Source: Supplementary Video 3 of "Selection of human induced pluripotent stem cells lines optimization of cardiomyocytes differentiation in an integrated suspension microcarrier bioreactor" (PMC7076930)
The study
The authors grow human induced pluripotent stem cells on Geltrex-coated Cytodex 1 microcarriers in a continuously stirred tank bioreactor, and test whether expansion, differentiation towards cardiomyocytes (CHIR99021, then the Wnt inhibitor IWR-1), purification and recovery can be run in one vessel.

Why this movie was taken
It is one of a series recorded at different stages of the 22-day process. It shows cell/microcarrier aggregates of the FR202 line (made from lung fibroblasts) on day 18, given as the end of the purification phase, when cells are kept in medium without glucose or pyruvate but with lactate. Single panel, greyscale transmitted light, no fluorescent marker; the large dark masses are the aggregates. The smaller objects around them are not identified for this movie. Frame interval, duration and scale are not given, and no clock or scale bar is visible in the first and last frames.

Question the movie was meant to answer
What do the aggregates look like at this stage, and what, if anything, do they do during the recording?

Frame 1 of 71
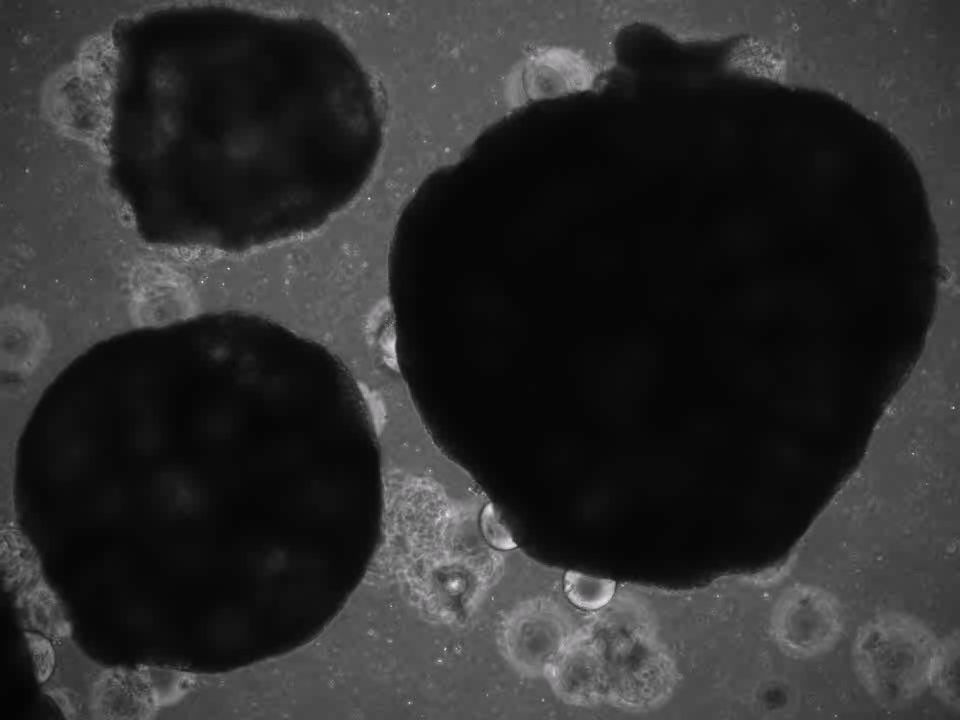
Each large aggregate is a tissue built by iPSC-derived cells around and between Geltrex-coated microcarriers. After CHIR99021 activates Wnt signalling to drive mesoderm formation, IWR-1 blocks it to favour cardiac fate. In other hiPSC cultures, the resulting cardiomyocytes fire spontaneously: calcium entry triggers release from internal stores, sarcomeres shorten, and gap junctions spread excitation so that a whole aggregate can twitch together. Lactate medium selects for these cells because they can convert lactate to pyruvate and oxidise it in mitochondria, whereas cells dependent on glycolysis starve. The recording can test whether the day-18 tissue still contracts, and whether neighbouring aggregates move independently.

At this point the tissue is compact and cohesive: three main aggregates, with part of a fourth at the field's edge, have mostly smooth, continuous margins and block nearly all transmitted light. Faint paler patches inside the two smaller ones may be embedded carriers. The largest carries a small lobe, perhaps from incomplete fusion. Smooth refractile spheres against its margin are probably bare or sparsely covered carriers, and the granular clumps nearby could be loosely attached or dying cells shed during selection. Opacity hides any necrotic core, and a single frame reveals neither cardiac identity nor beating.

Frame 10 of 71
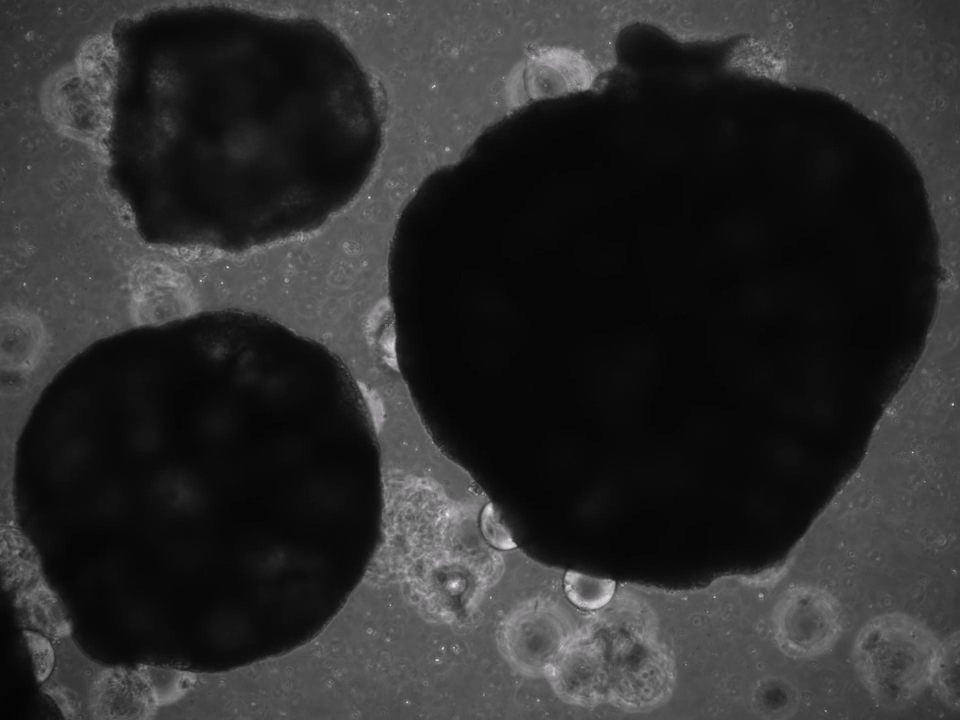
The largest aggregate shows no contraction over this interval. It keeps its outline, its width and its small lobe, and the refractile spheres against its margin are not pushed or pulled. The upper of the two smaller aggregates also holds its shape.

The tissue cut off by the field's edge does move. At frame 9 its margin and the sphere attached to it jerk slightly outward, and at frame 10 they pull back past their earlier position. The debris beside it follows, and so, more weakly, does the nearest part of the round aggregate, as if a tug spreads from there. A focus change would not move one corner alone, so a brief twitch of that partly hidden tissue is possible, although something outside the field could also have pulled it.

The largest aggregate's quiet does not rule out cardiomyocytes. In other hiPSC cultures, beating aggregates can rest for seconds between spontaneous action potentials, and here the frame interval is unknown. A stiff core of carriers, or weakly coupled cells, could also keep shortening too small to show. Cohesion with no new shedding says little about how many cells survived lactate selection.

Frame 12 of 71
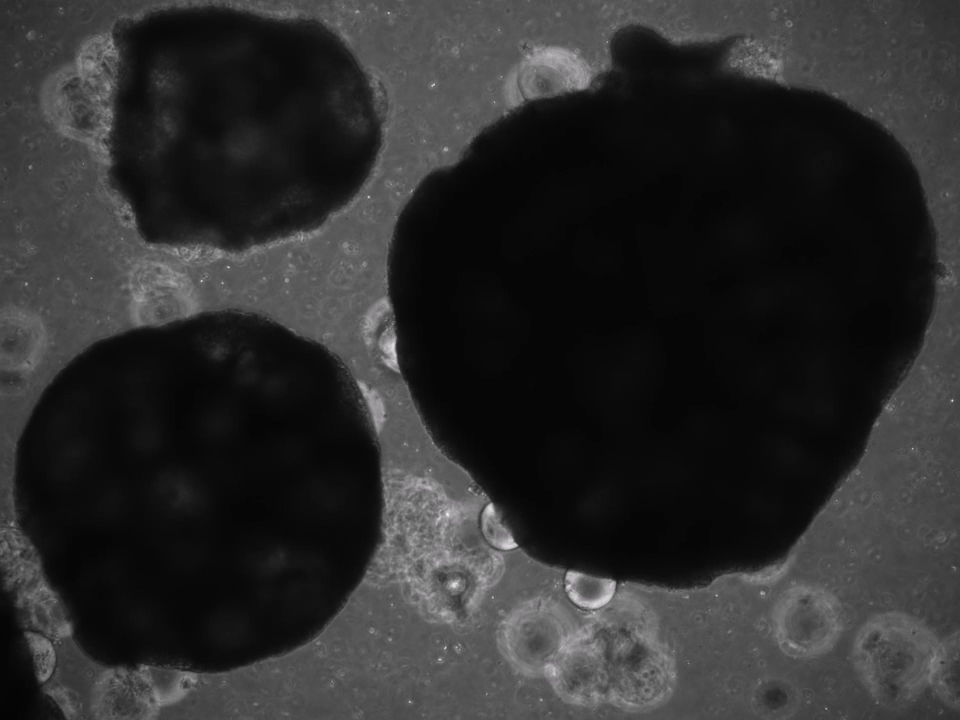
The largest aggregate has begun to move by itself, most likely the start of a contraction. Its upper part and the flank farthest from the other aggregates draw inward, and the small lobe swings toward the side facing its neighbours, narrowing the gap to the adjacent sphere. The near flank is pushed very slightly outward, so the tissue has so far tilted toward its neighbours more than it has narrowed. Nearly all of this happens in the last frame step, after a still one. The other aggregates and the loose clumps hold their places during that step, so stage drift or a focus change would not explain it.

The two spheres on its lower margin hardly move, so the displacement is uneven. Shortening may be concentrated in one region, or the whole tissue may be pulling against a resting point beneath it. If these are cardiomyocytes, a calcium rise is probably driving sarcomere shortening, with gap junctions recruiting enough cells to move the tissue. Passive rocking remains possible until the margin returns and the movement repeats. The neighbours' stillness suggests they are not electrically coupled to it.

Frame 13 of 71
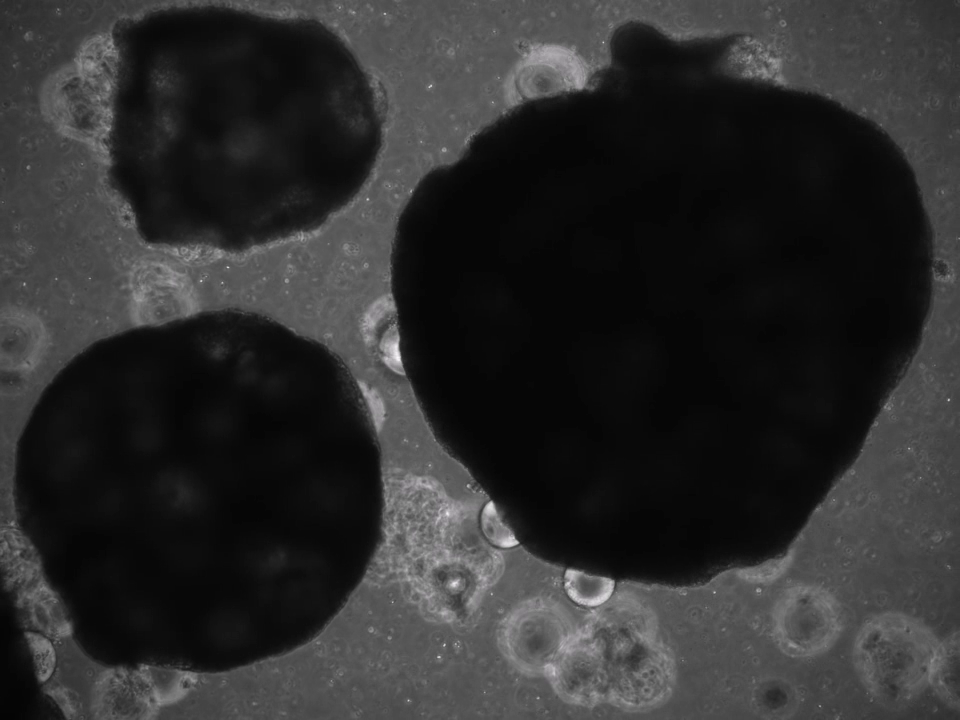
The largest aggregate is now actively shortening. The flank facing its neighbours, which had not drawn in before, moves inward and uncovers more of the sphere beside it, while the opposite flank pulls back from a small attached-looking particle. Two opposite margins converging narrow the tissue by about 1.7% of its width, which passive rocking or drift would not readily produce, so I now favour contraction over the rocking I had left open. The lobe shifts slightly outward as the body narrows, as expected if a nearly incompressible tissue bulges where it is less constrained.

The lower margin also lifts and carries its two spheres with it, about half as far as the flanks travel, so the movement is broad but uneven. Probably many cardiomyocytes, coupled by gap junctions, are shortening nearly together, with stiff carriers or contact with the dish limiting movement below. The granular clump between the aggregates is tugged by a trace, probably through fluid or loose matrix. The other aggregates stay still, consistent with independent pacing. Relaxation has yet to be seen.

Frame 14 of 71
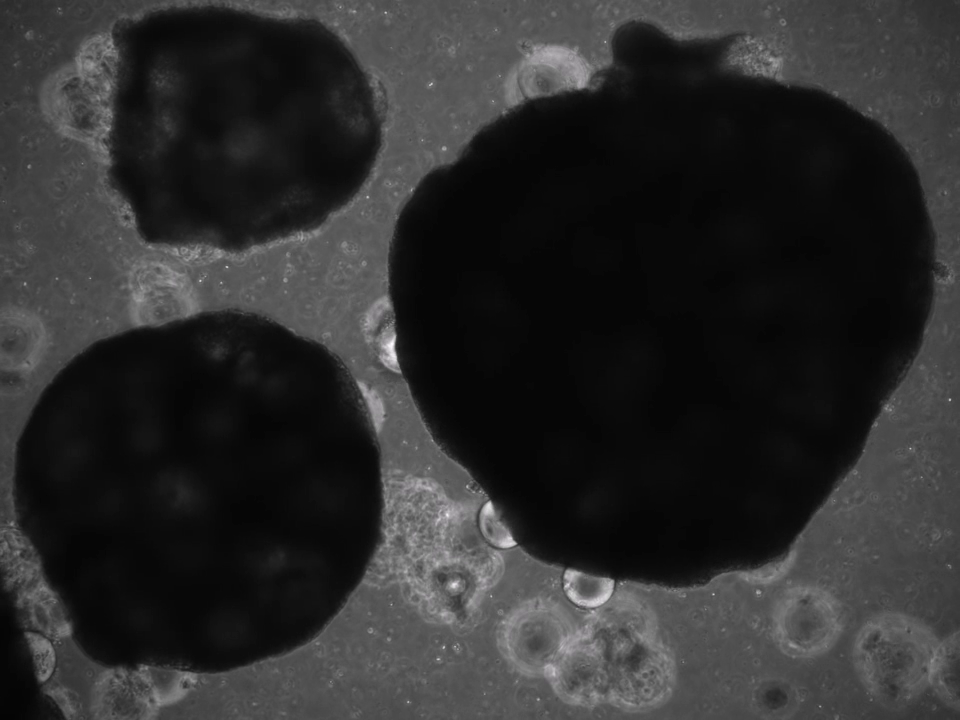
The largest aggregate has begun to relax. Its two flanks, which had converged, now spread apart: the side facing its neighbours covers part of the sphere it had uncovered, and the opposite flank moves back toward the small particle beside it. The lobe swings back away from the neighbours, reversing its earlier shift. This widening after narrowing supplies the relaxation I was waiting for and strengthens the case for a muscle-like twitch, although a repeat is still needed to show rhythmic beating.

The sphere on the lower flank shifts slightly outward with the margin, so it is probably attached to the tissue. If cardiomyocytes drive this, they are probably clearing cytosolic calcium by pumping it back into stores through SERCA and exporting it through the sodium–calcium exchanger. As cross-bridges detach, stretched or compressed matrix and carriers would help restore the shape. The other aggregates stay still, so this cycle remains confined to one tissue.

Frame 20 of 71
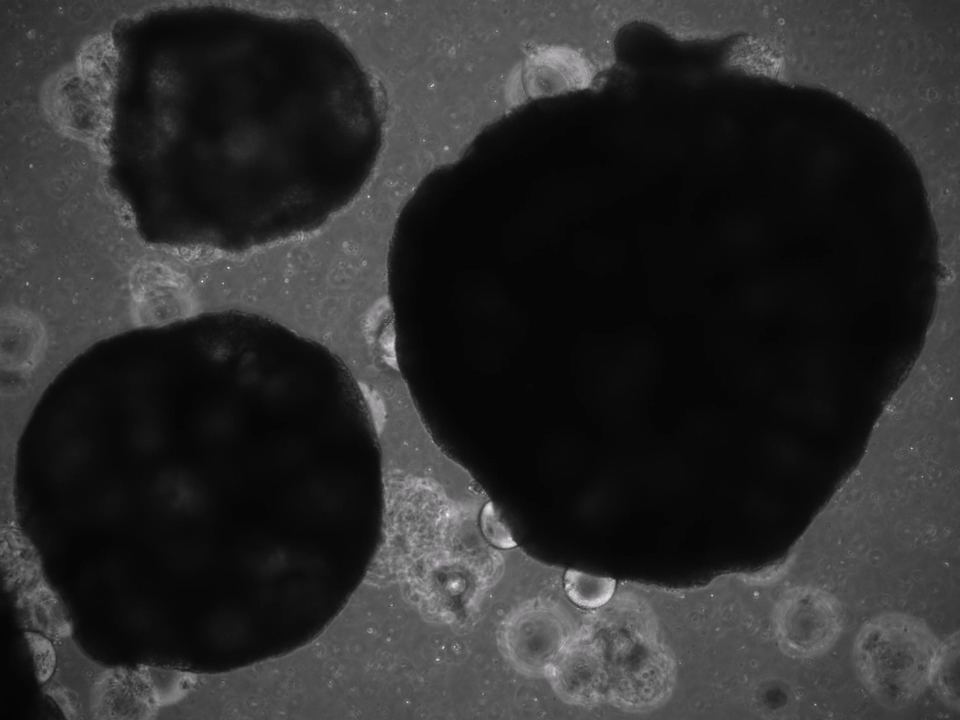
The largest aggregate finishes relaxing and then comes to rest. Its flanks keep spreading apart, covering more of the sphere on the side facing its neighbours and bringing the opposite flank outward toward the small particle, while the lobe continues its return swing. Most of this recovery comes in the first few frames and fades. Shortening took about two frame steps and lengthening slightly more, with a slowing tail. That profile suits a muscle twitch, in which tension probably decays as calcium is removed and cross-bridges detach, with elastic matrix restoring the shape. The width returns, but the position does not quite: the lobe rests slightly nearer the neighbours and the lower margin slightly higher than before the twitch, so the tissue may have slipped on whatever supports it.

The quiet that follows is probably the interval between action potentials, while pacemaker-like cells depolarise slowly toward threshold. With no second twitch yet, rhythm remains unproven, and the unknown frame interval prevents a rate. In the last frame or two the round aggregate's upper margin shifts by a trace with almost no narrowing, too little to call a twitch. The upper small aggregate stays still.

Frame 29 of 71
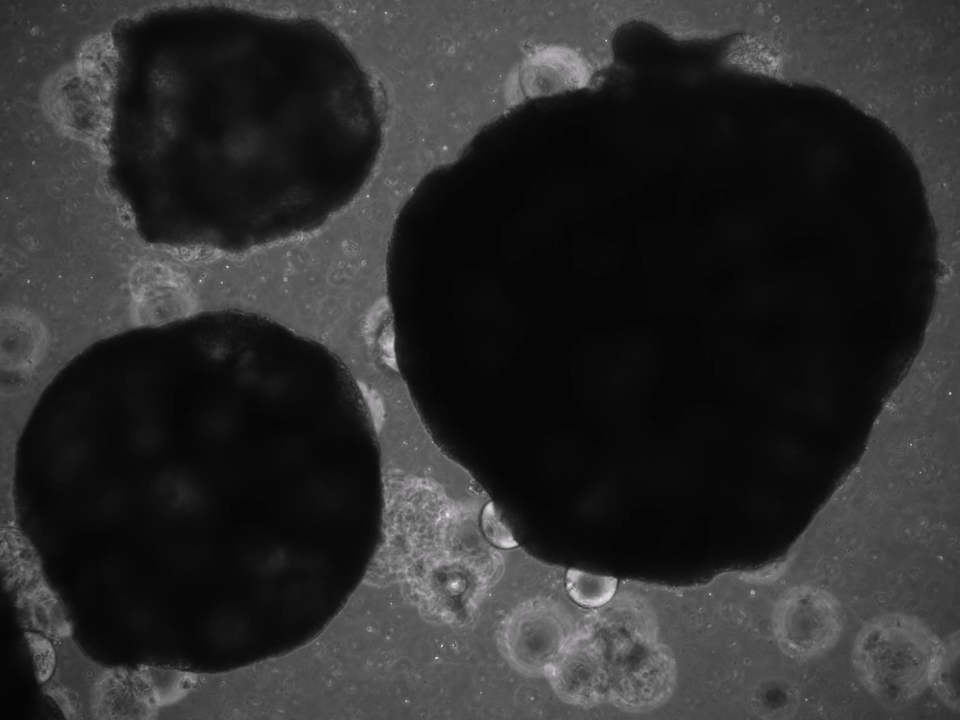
The largest aggregate stays at rest for nearly all of this interval. Its flanks hold their width, the lobe keeps its position, and the two spheres on the lower margin remain seated. The pause therefore already lasts several times longer than the twitch, so any rhythm would be slow, with the tissue relaxed most of the time. In other stem-cell-derived cardiomyocytes, weak resting potassium current lets the membrane drift toward threshold, helped by sodium–calcium exchange current that follows calcium release from stores and, modestly, by HCN current [PMC6042741]. A few pacing cells may be doing that here, probably held back by the many resting neighbours they must excite.

In the latest frame a second contraction is starting. The lobe swings toward the neighbours, the far flank draws in, the lower margin lifts and the near flank is pushed very slightly outward. This repeats the tilt that opened the first twitch, and it is several times larger than the jitter of the round aggregate's edges in the same step. The tissue has hardly narrowed yet. The smaller aggregates show no twitch during this interval.

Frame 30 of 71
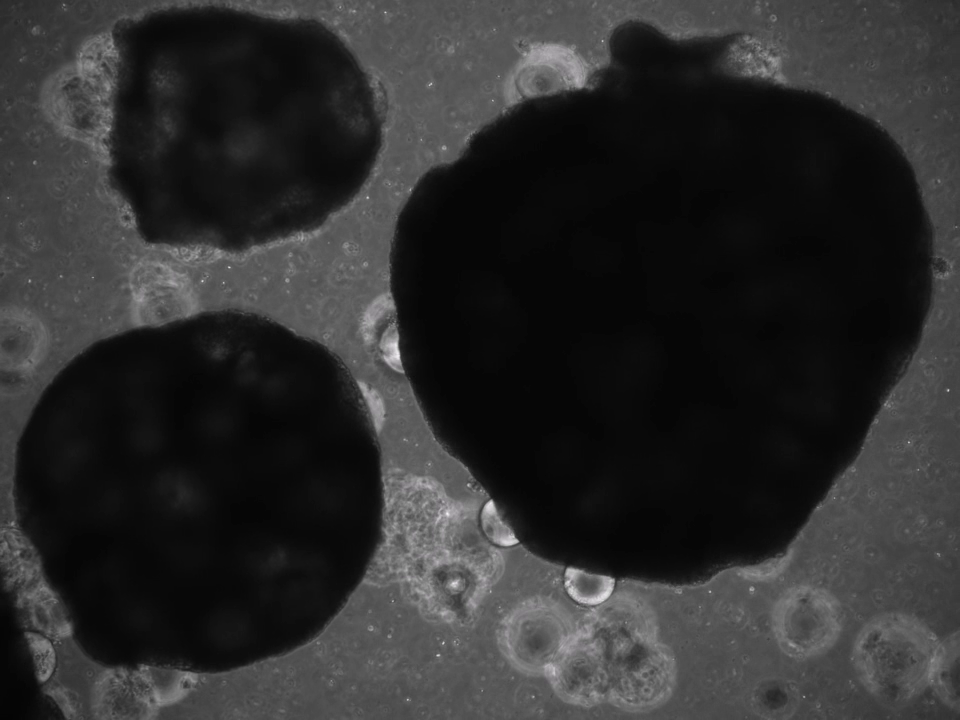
The largest aggregate contracts fully a second time. Its two flanks converge within this one frame step: the side facing its neighbours draws in and uncovers more of the sphere beside it, while the opposite flank pulls away from its small particle. The lobe swings further toward the neighbours, pushing or carrying the sphere next to it, and the lower margin and its two spheres lift, though less than the flanks move.

The tissue repeats the pattern of its first twitch, with the near flank again drawing in only after the lobe and far flank have begun to move. Excitation may start from the same pacing region and spread through the same coupled cells, though stiffness and anchorage could also set that pattern. The repeat makes spontaneous cardiomyocyte beating the best explanation. Seventeen frames separate the two beats, but one interval cannot establish regularity. The smaller aggregates remain still, so they do not follow this beat.

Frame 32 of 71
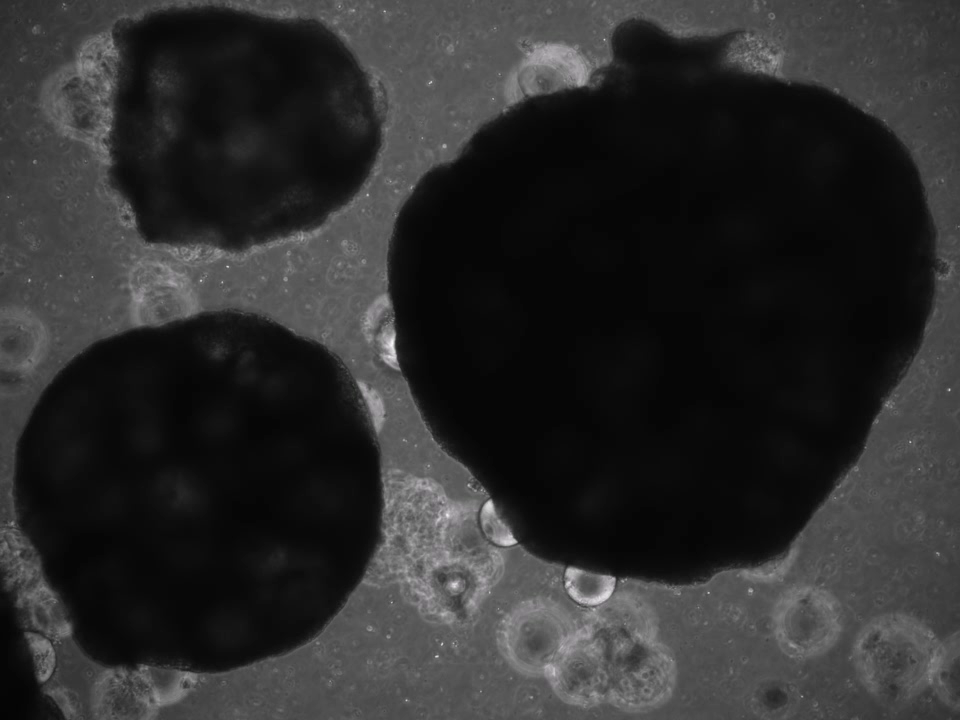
The largest aggregate reaches the peak of its second contraction and starts to relax. Its near flank holds in, perhaps drawing in slightly more, for one frame step. In the next step both flanks spread apart, so that the near side again covers part of its sphere and the far side approaches its small particle. The lobe swings back away from the neighbours, and the adjacent sphere follows it both ways, so the two are probably attached.

This completes a second narrowing and widening, with a time course close to the first. That repeatability suits an all-or-none action potential recruiting much the same coupled cells each time, with relaxation probably following calcium reuptake through SERCA and export through the sodium–calcium exchanger. Shape recovery also shows that the tissue remains elastic at the end of lactate selection. Recovery is still incomplete, and the smaller aggregates show no matching twitch.

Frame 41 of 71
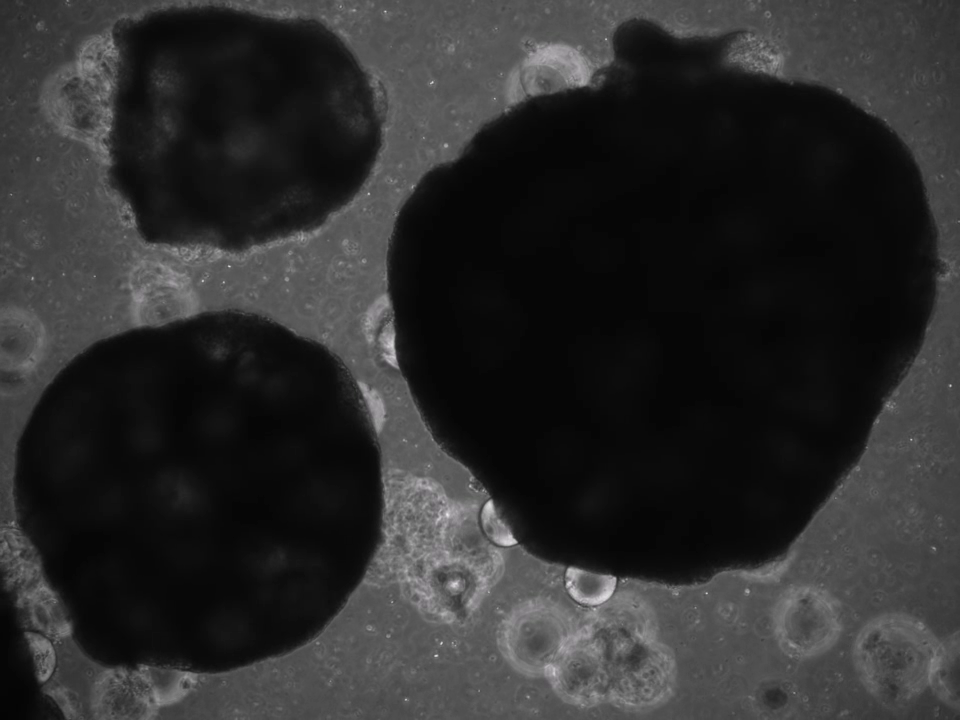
The largest aggregate completes the small remaining part of its second relaxation and returns to rest. Its flanks regain their resting width and the lobe settles a little farther from the neighbours. The lower margin does not sink back but rests higher than before this beat, so the tissue has again shifted toward its lobe side. In cardiomyocytes the quiet would be diastole: cytosolic calcium is low, few cross-bridges are attached, and pacing cells probably drift back toward threshold. If the spacing of seventeen frames holds, the next clear pull should come near frame 47, a direct test of regularity.

The round aggregate now twitches by itself. At frame 38 it narrows by about 0.6% along one diameter and widens slightly across it, then largely recovers over the next two frames while the largest aggregate rests. Shortening one way with bulging the other suits a nearly incompressible muscle-like tissue, weaker than its neighbour. The swing after it resembles the trace seen near frame 20, so an earlier beat probably fell between frames. The edge tissue also jerks at frames 33–34, as it did at 9–10. Separate timing suggests separate pacing; the upper small aggregate stays still.

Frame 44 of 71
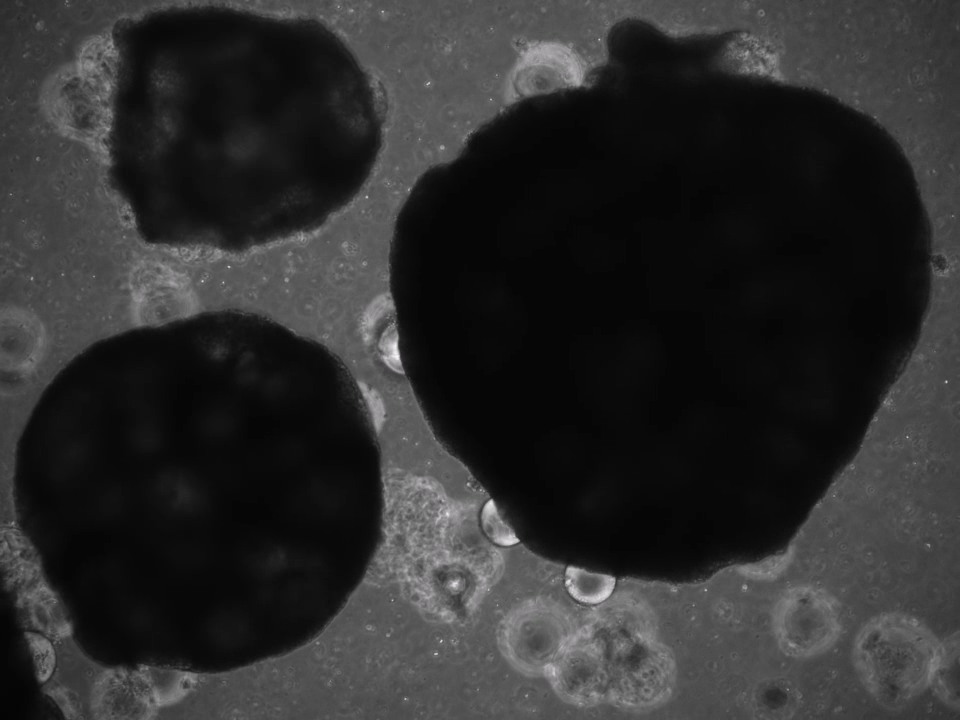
The largest aggregate contracts a third time, and earlier than a fixed rhythm would predict. After one quiet frame step, its lobe swings toward the neighbours and its far flank draws inward at frame 43. One step later the near flank pulls in and uncovers its sphere, while the far flank withdraws further from its small particle. The tissue has now kept this order in three beats, which fits a consistent activation site, although the early swing of the body toward its neighbours could also hide the first shortening on the near side.

If the frames are evenly spaced, the interval has shortened from about seventeen frames to about fourteen, so the rhythm is spontaneous but not strictly regular. Pacing cells probably reached threshold sooner, through small variations in membrane current or calcium release from stores. Competing pacing sites are possible, but the similar movement pattern gives them no support. The smaller aggregates stay still, and relaxation has yet to appear.

